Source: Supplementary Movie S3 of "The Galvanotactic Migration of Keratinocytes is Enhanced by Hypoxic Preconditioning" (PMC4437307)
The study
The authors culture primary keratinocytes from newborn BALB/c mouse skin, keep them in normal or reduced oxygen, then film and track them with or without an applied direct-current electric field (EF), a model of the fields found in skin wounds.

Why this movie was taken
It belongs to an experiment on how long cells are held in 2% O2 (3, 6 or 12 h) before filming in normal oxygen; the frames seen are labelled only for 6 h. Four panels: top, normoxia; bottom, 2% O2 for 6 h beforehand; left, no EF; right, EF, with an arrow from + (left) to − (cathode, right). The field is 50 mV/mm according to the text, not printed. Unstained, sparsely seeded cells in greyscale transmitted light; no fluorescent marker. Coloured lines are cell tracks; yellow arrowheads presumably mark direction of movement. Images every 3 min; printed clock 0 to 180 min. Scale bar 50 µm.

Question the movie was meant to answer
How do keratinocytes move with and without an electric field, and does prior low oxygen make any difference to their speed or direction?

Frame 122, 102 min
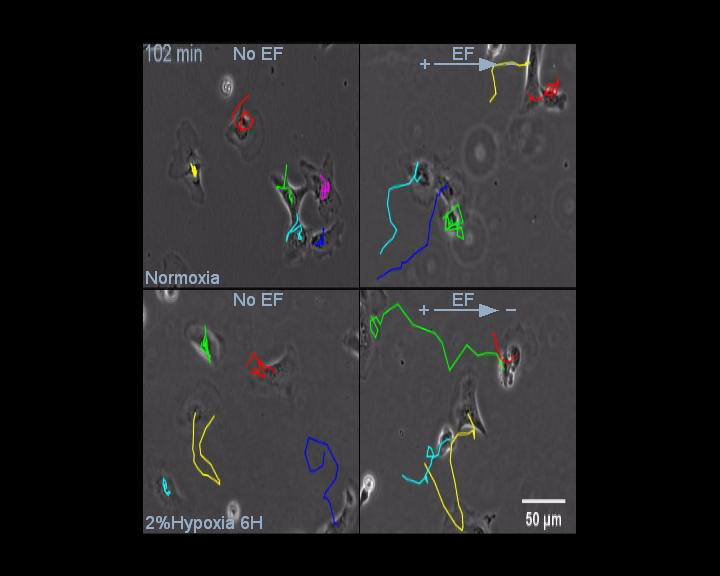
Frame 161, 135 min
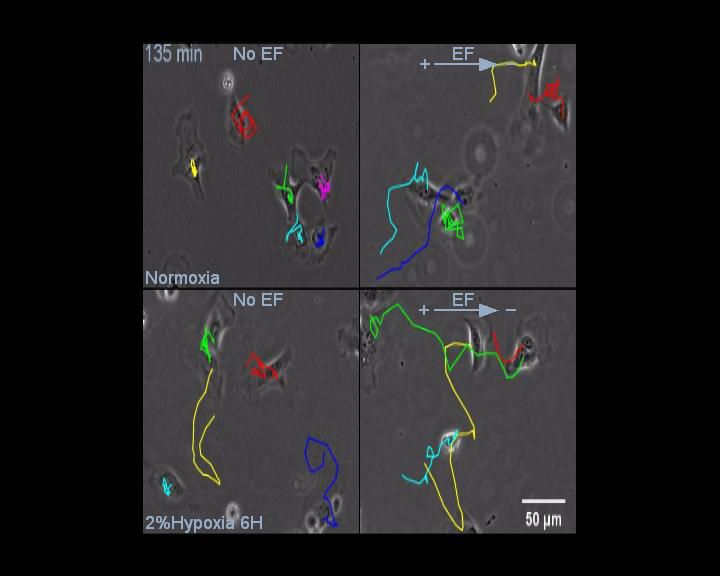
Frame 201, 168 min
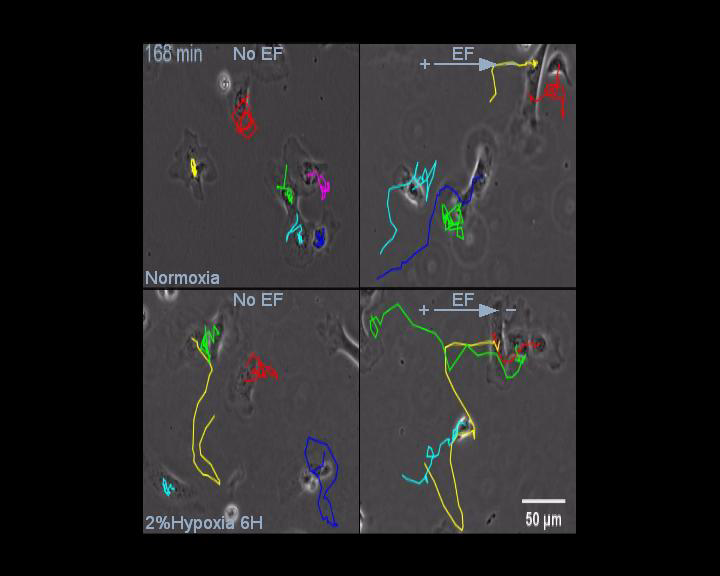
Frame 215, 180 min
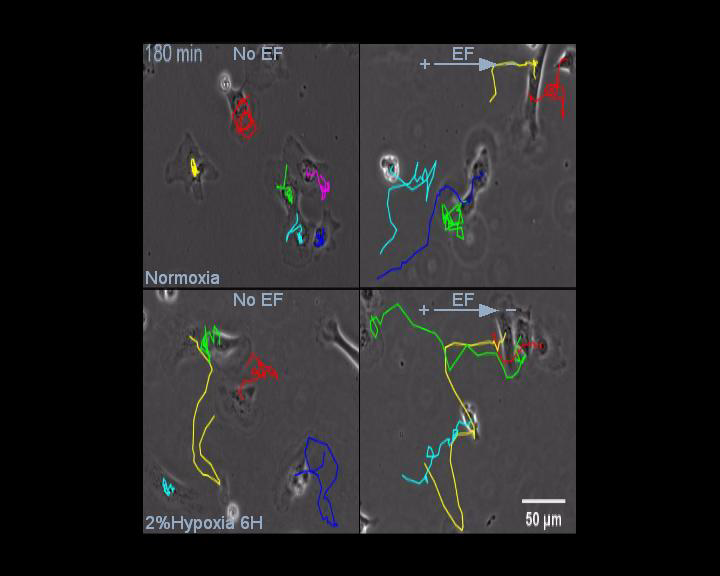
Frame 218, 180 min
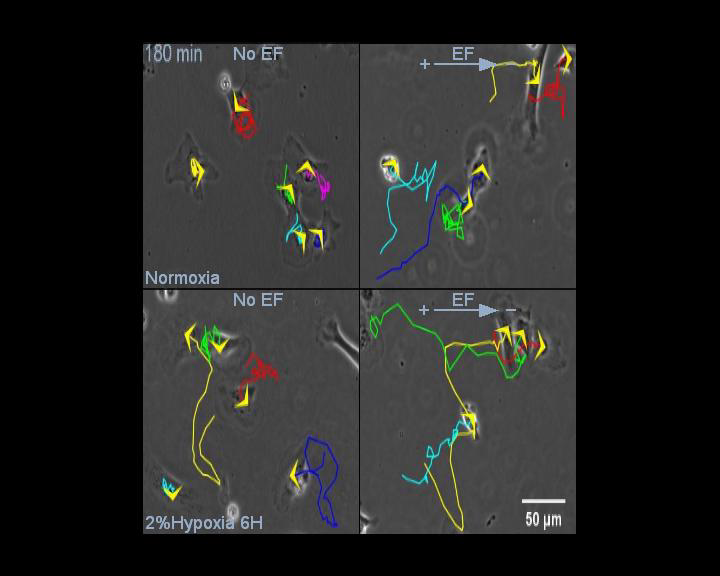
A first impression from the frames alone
A second keratinocyte turns cathodally on reaching the first cell's old path, then follows it: trail guidance rather than, or as well as, field guidance?. The mobile cell heads obliquely across the field and partly toward the anode until it reaches ground the first cell crossed at about 69-75 min. It sits on that path at 111-117 min. It then turns and advances cathodally nearly along the first cell's track until it joins the pair ahead (126-156 min). The notes credit the turn to the field. Keratinocytes are known to leave laminin-332 and membrane remnants on the substrate, so a laid-down track could have captured and steered the cell. A weaker second coincidence is that the small crawler ends on the spot this mobile cell occupied around 90-102 min. If real, cathodal displacement in this panel is not independent between cells and early responders could recruit later ones. Visible: the overlap of paths. Inference: any deposited cue; both cells could simply share the field direction.

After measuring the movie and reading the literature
One cell turns on another's old path
In one recording, one skin cell in an electric field turned toward the negative pole on ground another cell had left about 50 minutes earlier, but the movies do not show that the old path steered it, and the field with chance overlap is a sufficient, though unproven, explanation.

What decides the cause, field reversal or staining of the substrate, cannot be done on these movies. So I can say what is seen and how far chance explains it.

Seen: in one panel, one of four tracked cells wanders up and slightly toward the anode until, at 114-120 minutes, it stands 4-6 nominal µm from the track another cell left about 50 minutes earlier. It then turns and runs toward the cathode. No tracked cell touches it at the turn. The second coincidence, the small crawler, involves two cells that had been touching, so it says nothing about old trails.

Does it follow the trail? It first moves along the leader's steep arm in the reverse direction, then runs nearly straight where the leader zigzagged. Uncorrected, its steps differ clearly from three of the four neighbouring trail segments; corrected for the movie's apparent stretch, the last part is nearly parallel. Reverse travel does not exclude a deposit without direction. But the same cell had turned cathodally an hour earlier, far from that trail.

Across 11 responsive field panels, cells spent no more time on old trails than on decoys. Alignment was at decoy level uncorrected and slightly higher corrected (0.25-0.30 vs 0.16, P 0.05), below synthetic followers. My signed measure would miss two-way following. At entry to old trails, 11 of 15 turned more cathodal, more than decoys; most of this came from cells being headed more anodally beforehand. Why they were is untested. With heading matched, the 7 anodal entries did not clearly exceed off-trail steps (0.54 vs 0.29, P 0.13). All 15 did weakly (0.56 vs 0.30, P 0.04), but P ranged from 0.03 to 0.43 over settings.

I therefore hold, by inference and at about 70%, that the field and the cell's own intermittent persistence explain the turn. Contact with the crawler possibly launched the excursion. Trail guidance, in strong or weak form, gets about 12%. The deposit is unseen, and the fibronectin coat, serum and a day of earlier culture could mask it.

The paper plots origin-centred tracks, including Fig 4 for this experiment, and does not discuss trails. The nearest work opened shows footprint guidance in MDCK cells without a field. Keratinocyte laminin-332 trails are known, as are field-altered contacts between corneal cells. Nothing new is established here.

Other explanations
1. Guidance or re-orientation by deposited matrix or membrane, about 12%. For: turn 4-6 nominal µm from the trail, antiparallel step along it, 11 of 15 pooled entries turn cathodally, weak alignment and heading-matched excess; keratinocytes leave laminin-332 on trails. Against: no occupancy excess, anodal-entry control not significant, zigzag not copied. Deposit is unseen. Fibronectin coating, 24 h prior culture and 20% serum may blur any trail (inference).

2. Contact with the small crawler launched the upward/anodal run and the field re-asserted itself: about 35% as a contributor, compatible with the best explanation. For: crawler abuts the rear at 96-102 min, just before the run. Against: 1 event; an earlier contact at 54-66 min was followed by a cathodal move instead.

3. Attraction to the pair ahead, about 10%. For: it ends lying beside them; S5 panel D shows gathering by eye. Against: 68-89 nominal µm away at the turn, and the field points the same way.

4. Line-drawing artefact or drift, under 3%. The cell body itself turns.

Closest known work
Nearest opened: PMC8257581, MDCK cells leave long-lived fibronectin/laminin footprints that steer later movement. Same: proposed mechanism. Differs: patterned substrates, no field, tested experimentally.

PMC3341393 (opened): migrating human keratinocytes deposit laminin-332 on trails; deposited matrix aids adhesion and suppresses migration. Differs: no field, no follower test.

PMC8657402 (opened): laminin-332-rich keratinocyte trails as a diagnostic substrate; no guidance test.

PMC12044391 (opened): a field alters contact inhibition and alignment between corneal epithelial cells. Same: neighbours matter in a field. Differs: touching cells, not old trails.

Abstract only: PMC10431708 (fibroblast tracks guide cancer cells); PMC4761929 (matrix modulates galvanotaxis of brain tumour cells).

Left as new: nothing shown. Trail-following by keratinocytes in a field was not found in 7 searches, and these movies do not establish it.

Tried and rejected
Line artefact: rejected from cell bodies. First tracker lost the focal cell; replaced. Checks returned no output; faster versions were checks. Excess turning at trail entry was checked with shifted and swapped trails, without the focal panel, with near neighbours excluded, and with heading-matched controls: reduced to a weak residual, not abolished. Panels with 5 mM NAC and the normoxic 25 mV/mm panel were left out as non-responsive, a choice I made. Not run: axial (two-way) alignment, and a test of why real entries are more anodal. Shared routes in S1 look like pairs moving together, and S5 D like gathering by contact (by eye). In the first version of this report I wrote 9 panels and 9 searches; the correct counts are 11 and 7.

